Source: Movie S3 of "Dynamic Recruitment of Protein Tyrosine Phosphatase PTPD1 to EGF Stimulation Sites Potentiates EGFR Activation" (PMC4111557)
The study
The authors use live confocal microscopy in human breast cancer cell lines to ask how a tyrosine phosphatase, PTPD1, behaves in cells given epidermal growth factor (EGF), and how it relates to the EGF receptor.

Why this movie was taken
It accompanies the part of the study concerned with the actin cytoskeleton during EGF stimulation. PTPD1 is not labelled here. The caption gives the cells as MDA-MB-468, stimulated with EGF coupled to the far-red dye Alexa647. Green is taken to be actin (the paper describes an actin-GFP plasmid) and blue the labelled EGF; the caption does not state the colours. Time-lapse images are single confocal sections, one every 30 s, with 500 ng/ml EGF-A647 added to the chamber; the frame at which it was added is not stated. The movie has 50 frames in a single panel, without a printed clock or scale bar. Cells were plated on fibronectin-coated glass.

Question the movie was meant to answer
How are actin and EGF distributed in these cells over time during EGF stimulation, and is there any relation between the two?

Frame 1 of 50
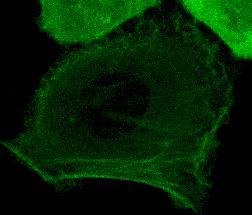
These MDA-MB-468 breast cancer cells, a line known for very high EGF receptor levels, hold their shape by balancing adhesion to fibronectin against actomyosin tension. EGF should disturb that balance. In other cells, ligand-bound receptors dimerise, phosphorylate each other and signal through PI3K, Rac and PLCγ to cofilin and Arp2/3, loosening existing actin bundles and building branched networks that push out ruffles. The receptors are meanwhile internalised with their ligand. The labelled EGF, at a saturating dose, should therefore mark first the surface and then endosomes, while actin-GFP reports where filaments gather.

At present the central cell looks unstimulated: no EGF signal is detectable at its membrane or inside, so ligand has probably not been added or not yet bound. The cell is spread and under tension. Its free edge bows inward between pointed corners, lined by a thick actin cable, with thinner stress fibres running roughly parallel behind it. That is the expected shape of a contractile edge slung between adhesions. Elsewhere the margin carries a broader, weaker actin band with fine fringes, and the nucleus excludes most actin-GFP. Two brighter neighbours show mostly diffuse signal, probably because they express more actin-GFP, whose unpolymerised pool would hide filaments.

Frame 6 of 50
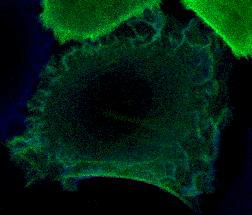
EGF has now bound, and the central cell is throwing its margin into protrusive folds within about two and a half minutes at most. Frame 2 repeats frame 1 exactly, so ligand first shows at frame 3, and it soon lines the margin. The peripheral actin band breaks into folds and curved ruffles almost all around the cell, the quick response expected if receptor signalling through Rac drives Arp2/3 branching. The margin facing the neighbours was already lacy before ligand, so EGF may partly amplify existing activity. Near one corner, the straight edge cable frays and gives way to a ruffling lobe. The thick concave cable persists, probably still held under tension by its adhesions, with EGF-bearing membrane folds appearing beyond it.

Many inner stress fibres also fade, but mostly in one step between frames 3 and 4. The nuclear profile widens by about 40% in that step and both bright neighbours dim inside, so a focus shift away from the substrate probably explains much of it.

EGF and actin overlap most clearly in the ruffles. Folded membrane packs more receptor into the section, so this need not mean direct coupling. No distinct endosomes are evident yet. One bright neighbour's edge brightens from frame 4 to 6, perhaps a shared response. Faint EGF beside the cell probably marks cells lacking actin-GFP.

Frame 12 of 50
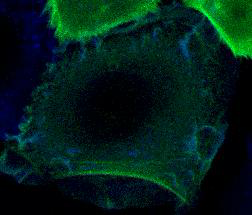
The cell is now turning ruffling into spreading. Over three minutes, thin sheets advance into the gap between its neighbours, along the right side and past the concave cable. There, small tongues emerge by frame 8, then widen and merge until they span the bay by frame 12. Their weak actin suits a thin branched lamellipodium, probably Arp2/3-driven. The cable barely moves, so protrusion bypasses this tensed bundle without dismantling it, whereas the last fibre crossing the nuclear region fades by about frame 10.

On the right, a ruffle ridge shifts inward as new margin forms outside it, consistent with folds sweeping rearward.

EGF and actin begin to separate: older folds keep strong EGF as their actin weakens, and from frame 9 EGF patches without matching actin appear behind the cable. These may be early internalised ligand, perhaps via macropinocytosis, but dorsal folds cut by the section could look similar. The cable itself carries little EGF, so the overlap follows ruffling membrane rather than actin generally.

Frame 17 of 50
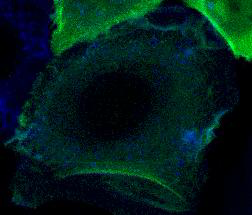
The cell is starting to sort EGF away from actin: surface ruffles are collapsing and ligand is left in compact deposits further in. On the right, the looped ruffle narrows and closes by about frame 15, leaving a dense EGF patch with little actin just inside the margin. The upper right ridge likewise shrinks to a patch. This strengthens the case for uptake, perhaps by macropinocytosis, though a collapsed fold still on the surface remains possible. Smaller EGF spots now dot the cytoplasm and both actin-bright neighbours, probably early endosomes.

Protrusion continues. The left corner's ruffling lobe folds, then drops as a straight-edged sheet that flattens by frame 17, joining the one beyond the cable. Fine filaments appear in that sheet from about frame 15, while the cable's right half thins. The sheet is probably building its own bundles and may be taking over some load. Between the neighbours, an EGF- and actin-rich fold shifts inward behind new margin, and the left neighbour advances too.

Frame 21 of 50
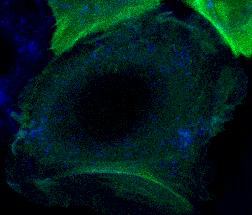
Ruffling has become local, and EGF is turning increasingly punctate inside. Over these two minutes, the dense patch near the right margin moves slightly inward and loosens into a cluster of spots, and the upper right deposit also breaks up. Other spots collect behind the left corner ruffles. Fragmentation without matching actin makes internalised ligand, sorted into endosomes, likelier than folds left on the surface, though nothing here marks the compartments. The left neighbour without visible actin-GFP gains brighter EGF clumps too.

The edge keeps remodelling. The upper left margin loses its tufts and advances as a smooth, thin sheet. Between the neighbours, the actin-bearing fold now moves outward, refilling the hollow in front of it. At the lower left, the flattened sheet refolds by frame 19 into an EGF- and actin-rich ridge, which is carried inward toward the cable's end.

The cable persists but blurs as actin fills the sheet beyond its right half, probably as newly built network. Slight EGF now lines it, perhaps on overlying membrane.

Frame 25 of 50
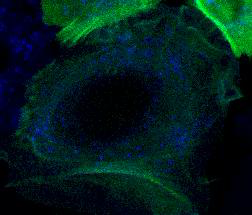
The cell is losing ground at its left corner while protruding elsewhere, and more of its EGF now sits in discrete spots. The spots ring the nucleus, especially on the side toward the neighbours and above the cable. The dense right-hand cluster keeps loosening. Little actin outlines these spots, which fits ligand moving into endosomes, though single sections cannot exclude spots drifting into focus.

The left corner's tufts shorten by frame 23 and its margin draws inward, probably as adhesions weaken or contraction outpaces Arp2/3-driven growth. Just below it, however, the thin sheet spreads outward past the corner by frames 23–24, so gain and loss are only a short distance apart. The actin-bright neighbour above retracts its corner too, opening a gap. Parallel bundles stand out in that corner, suggesting traction on remaining adhesions. Between the neighbours, meanwhile, the cell fills the space with folded, EGF-bearing membrane. On the right, a ruffle thins along the margin, then rises by frame 25 as an angular fold.

At the lower left, the ridge gives way to a thin actin strand continuous with the cable, perhaps newly aligned under its tension. The cable itself softens further as actin spreads through the sheet beyond it.

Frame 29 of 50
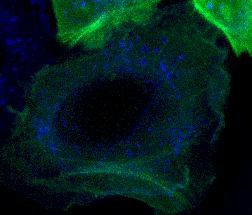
The cell's EGF is now resolving into discrete, probably endosomal carriers, while its newly spread edge starts to pull back. Between the nucleus and the neighbours, blurred EGF patches give way to rounded spots, many of which can be followed from frame 27 to 29 and shift only slightly. Persistence without matching actin argues further against surface ruffles. The elongated deposit beside them may be clustered or fusing vesicles.

Beyond the cable, the sheet's outer margin withdraws from frame 26 and bows inward, as if tension is re-forming a concave edge between adhesions. The cable meanwhile dims along its right half and a fold rises near that end by frame 28, so it probably shares load with the sheet's own actin. The lower left strand is lost by frame 27 as actin-bearing sheet spreads there.

On the right, the angular fold flattens into a smooth sheet by frame 28, then the margin retracts and ruffles, opening a notch beside the neighbour. The upper neighbour pushes a lobe past its bundles even as its left flank retracts.

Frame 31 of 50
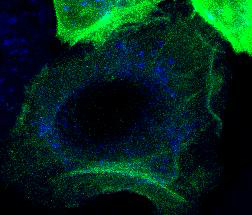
The cell's right flank stops spreading, and actin gathers into a line set inside its edge. The scalloped margin of frame 29 is replaced by frame 30 with a thin, nearly straight actin line. The actin-bearing sheet outside it shrinks to a small triangular remnant by frame 31, though faint EGF-bearing membrane stays beyond. EGF runs along the line at about twice the level just inside. The concave cable carried little extra EGF when it was sharp, so this favours an upright ruffle ridge, whose doubled membrane packs in receptor, over a contractile bundle strung between adhesions. Folded membrane lying over a bundle could look the same.

The rest of the border partly retracts. The left corner's spike shortens. The sheet beyond the cable bows further inward, and the fold near the cable's right end shifts toward the nucleus. The cable's sharper look is uncertain evidence of re-bundling, because actin signal and noise jump across all cells in frame 31 while EGF signal does not, probably from a detector or display change.

EGF spots stay clustered around the nucleus with little matching actin, so uptake products persist as the actin edge reorganises.

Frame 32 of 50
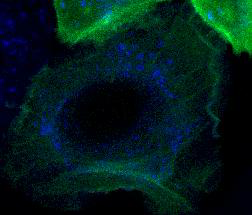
The right flank's actin line persists and begins to bow outward. Within 30 s its lower half keeps the same kinked, narrow course, while its upper half shifts outward and absorbs the triangular remnant into a broader band, leaving a smoother margin. EGF still lies along the line at about twice the level just inside. A line rich in ligand that drifts outward with the edge suits an upright ruffle ridge or folded margin better than a bundle pulled straight by tension, though the frames cannot settle it. The fold near the cable's right end fades, probably as it collapses.

Actin-GFP signal falls in every cell at once, back to its level before frame 31, so that jump was not a biological pulse. The cable softens again with it, so its sharper look there is no evidence of re-bundling. The sheet beyond it holds its concave edge.

EGF is clear as separate rounded spots above the nucleus, joined by a short chain toward the right flank, still without matching actin. This fits persistent, probably endosomal ligand.

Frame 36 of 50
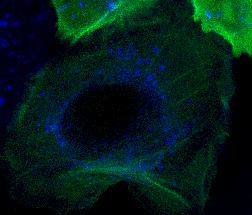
The cell is spreading again at its edges while bundles grow clearer inside. Beyond the cable, the concave margin breaks into tufts by frames 33–34. The sheet to their left then advances, so the bay narrows to a peak just under the cable. That smooth arc was therefore not a settled contractile edge. On the right, the ridge bearing actin and EGF moves outward as a nearly straight margin until frame 35, then breaks up in frame 36 with faint membrane outside it. The lower right flank also refills, ending in a margin lined by thin actin.

Fine parallel filaments between nucleus and right flank, faintly visible since about frame 30, sharpen, and the cable narrows into crisp strands toward its right corner. They are probably stress fibres taking load on new adhesions. Bundles sharpen in a neighbour too, and the nuclear profile shrinks by about an eighth, so a lower focal plane probably contributes.

EGF spots persist individually, and clusters on three sides of the nucleus all shift inward. A focus change alone would not readily move recognisable clusters sideways from all sides, so this fits centripetal endosome transport, which in other cells depends on dynein (PMC7889693). The spots do not visibly follow the new filaments, so internalised EGF and actin remain largely separate.

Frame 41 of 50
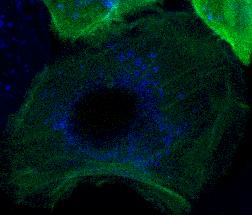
The cell is pulling its lower side back into a tensed concave edge while spreading on its right. Beyond the cable, the sheet withdraws from about frame 38, and the narrow peak opens into a smooth, actin-lined arc by frame 41. This margin now runs close beneath the old cable, so shared contraction is likely, with the cable perhaps limiting retreat.

On the right flank, thin membrane advances most clearly in frames 40–41, leaving a broad actin band inside the new margin, probably former edge or ruffle actin. The fine filaments beside the nucleus remain, some as long parallel lines reaching toward the flank, so they last for minutes, as anchored stress fibres would. A gap opens at the upper neighbour by frame 38, then partly refills with thin folds. That neighbour's bundle broadens as its left flank spreads.

EGF spots crowd closer around the nucleus, consistent with continued inward transport, still without matching actin. The nuclear profile shrinks by a further fifth, suggesting a focus or shape change that could exaggerate this crowding and help keep basal filaments in view.

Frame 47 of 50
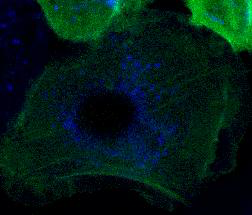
The cell's lower margin retreats almost to the old cable and stops there, supporting the idea that this tensed bundle limits retraction. The sheet beyond it breaks into tufts in frame 42 and is mostly gone by frames 44–45, leaving the thinning cable as the actin-rich edge, with a faint fringe outside it and a few strands near its left end that resemble retraction fibres. By frame 47 faint membrane is advancing past it again, most clearly near its ends. The left corner, meanwhile, spreads outward as a broad sheet from frame 44.

On the right flank, folds rise and flatten repeatedly. At frame 47 a thin outer loop encloses an actin-poor gap beside a scalloped actin line, perhaps a cup-like ruffle or a fold touching down; no closure is seen. The right-hand neighbour loses its pointed corner.

Fine filaments between nucleus and upper right flank stay visible to frame 47, which strengthens their reading as stress fibres, although the nuclear profile keeps shrinking, so a section nearer the substrate may favour them. EGF spots remain perinuclear without matching actin, so these edge cycles continue after much of the visible ligand has moved inside.

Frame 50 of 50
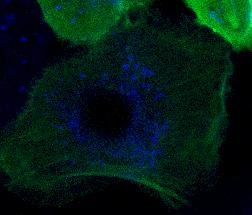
The cell ends the movie still remodelling its edge, with much of its visible EGF inside. The right flank pulls in as a whole. Its thin outer loop breaks up by frame 48, and by frame 50 the outer membrane has withdrawn while the inner actin edge has moved out to meet it, closing the gap. No EGF-rich compartment is left there, so a fold touching down now looks likelier than a macropinocytic cup. Above it, thin membrane withdraws and actin gathers into a narrow line along the margin, probably a ridge or a contracting edge. EGF on this line is about twice the level just inside, as on this flank's earlier ridge, so some ligand probably remains at the surface or has rebound there.

The faint lobe past the cable's right half collapses by frame 48, and that end splays into strands. Past the left half, a faint fringe keeps widening to the end, so the cable marks the actin-rich edge without being an absolute limit. The right neighbour's small lobe appears and withdraws within about a minute.

EGF spots stay perinuclear without matching actin. Overall, EGF and actin overlap most widely in early ruffles and again on later edge ridges, but separate inside the cell as ligand moves inward while actin keeps cycling at the edge.

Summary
With EGF, a tensed, fibronectin-attached cell becomes more protrusive at its edge, while the ligand moves inward. At the start, the central cell holds a concave edge with a thick actin cable, some lacy margin facing its neighbours and no detectable EGF. The first two frames are identical; ligand appears by about 1 min. By 2.5 min ruffles rich in EGF and actin ring much of the margin. Many fine stress fibres fade, largely in one step that looks like a focus shift. From 3 to 8 min thin sheets spread beyond the cable, probably through Rac and Arp2/3, as ruffles collapse and leave EGF deposits low in actin. The visible cell area grows by about a fifth between 1 and 10 min. From 10 to 14 min the deposits break up and rounded spots, probably endosomes, become distinct; they then move in around the nucleus until the end (24.5 min). Meanwhile the edge cycles locally between protrusion and retraction. The sheet beyond the cable is mostly gone by about 22 min, leaving the dimmed original cable, with a faint fringe outside it, as the actin-rich edge. Fine fibres near the right flank become visible from about 14 min and persist beyond 20 min. The nuclear profile shrinks over the same period, so focus or cell shape partly sets what is seen.

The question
EGF and actin are related mainly at folded edges. Both gather in margin folds around frames 3–12; from frame 9, and clearly by frame 17, EGF deposits lie where actin is weak. In frames 29, 36 and 50, EGF sits in perinuclear spots without matching actin. The share of the cell's EGF signal lying away from the margin rises from about 30% to 55%. The overlap does not vanish, however: actin ridges on the right flank in frames 30–35 and 48–50 carry EGF at about twice the level just inside. The movie therefore answers the distribution part clearly for this cell and the relation only partly. Folded membrane alone could create the overlap, and a thin coat of actin on vesicles could be missed. There is no membrane or endosome marker and no unstimulated control of these cells to show that EGF caused the actin changes. In the study's companion movie, MCF7 cells already shift folds along their edges before EGF, so some ruffling can occur without it.

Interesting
1. The concave cable survives the whole movie, and the sheet's retreat stops close to it. It may be a load-bearing bundle resistant to EGF-driven turnover, although it dims by nearly half. Its persistence is clear; its mechanical role is moderately likely. Laser-cut it during stimulation, image myosin II and paxillin, and compare with myosin inhibition.

2. A looped ruffle closes into a dense EGF patch (frame 17) that loosens into a cluster of spots by about 10–12 min. Ruffles may deliver ligand in bulk, perhaps by macropinocytosis, before it is sorted. My confidence is low to moderate, because a collapsed surface fold fits the early stage. Test with fluid-phase dextran, Rab5, an acid wash, three-dimensional imaging and macropinocytosis or clathrin inhibitors.

3. Edge cycling continues after much of the visible EGF is inside, and late ridges still carry EGF. Remaining surface receptors, endosomal receptors or intrinsic edge dynamics could sustain it. The timing is fairly clear, the cause unknown. Wash out ligand, add an EGFR kinase inhibitor late, block endocytosis, and record unstimulated cells with a Rac sensor.

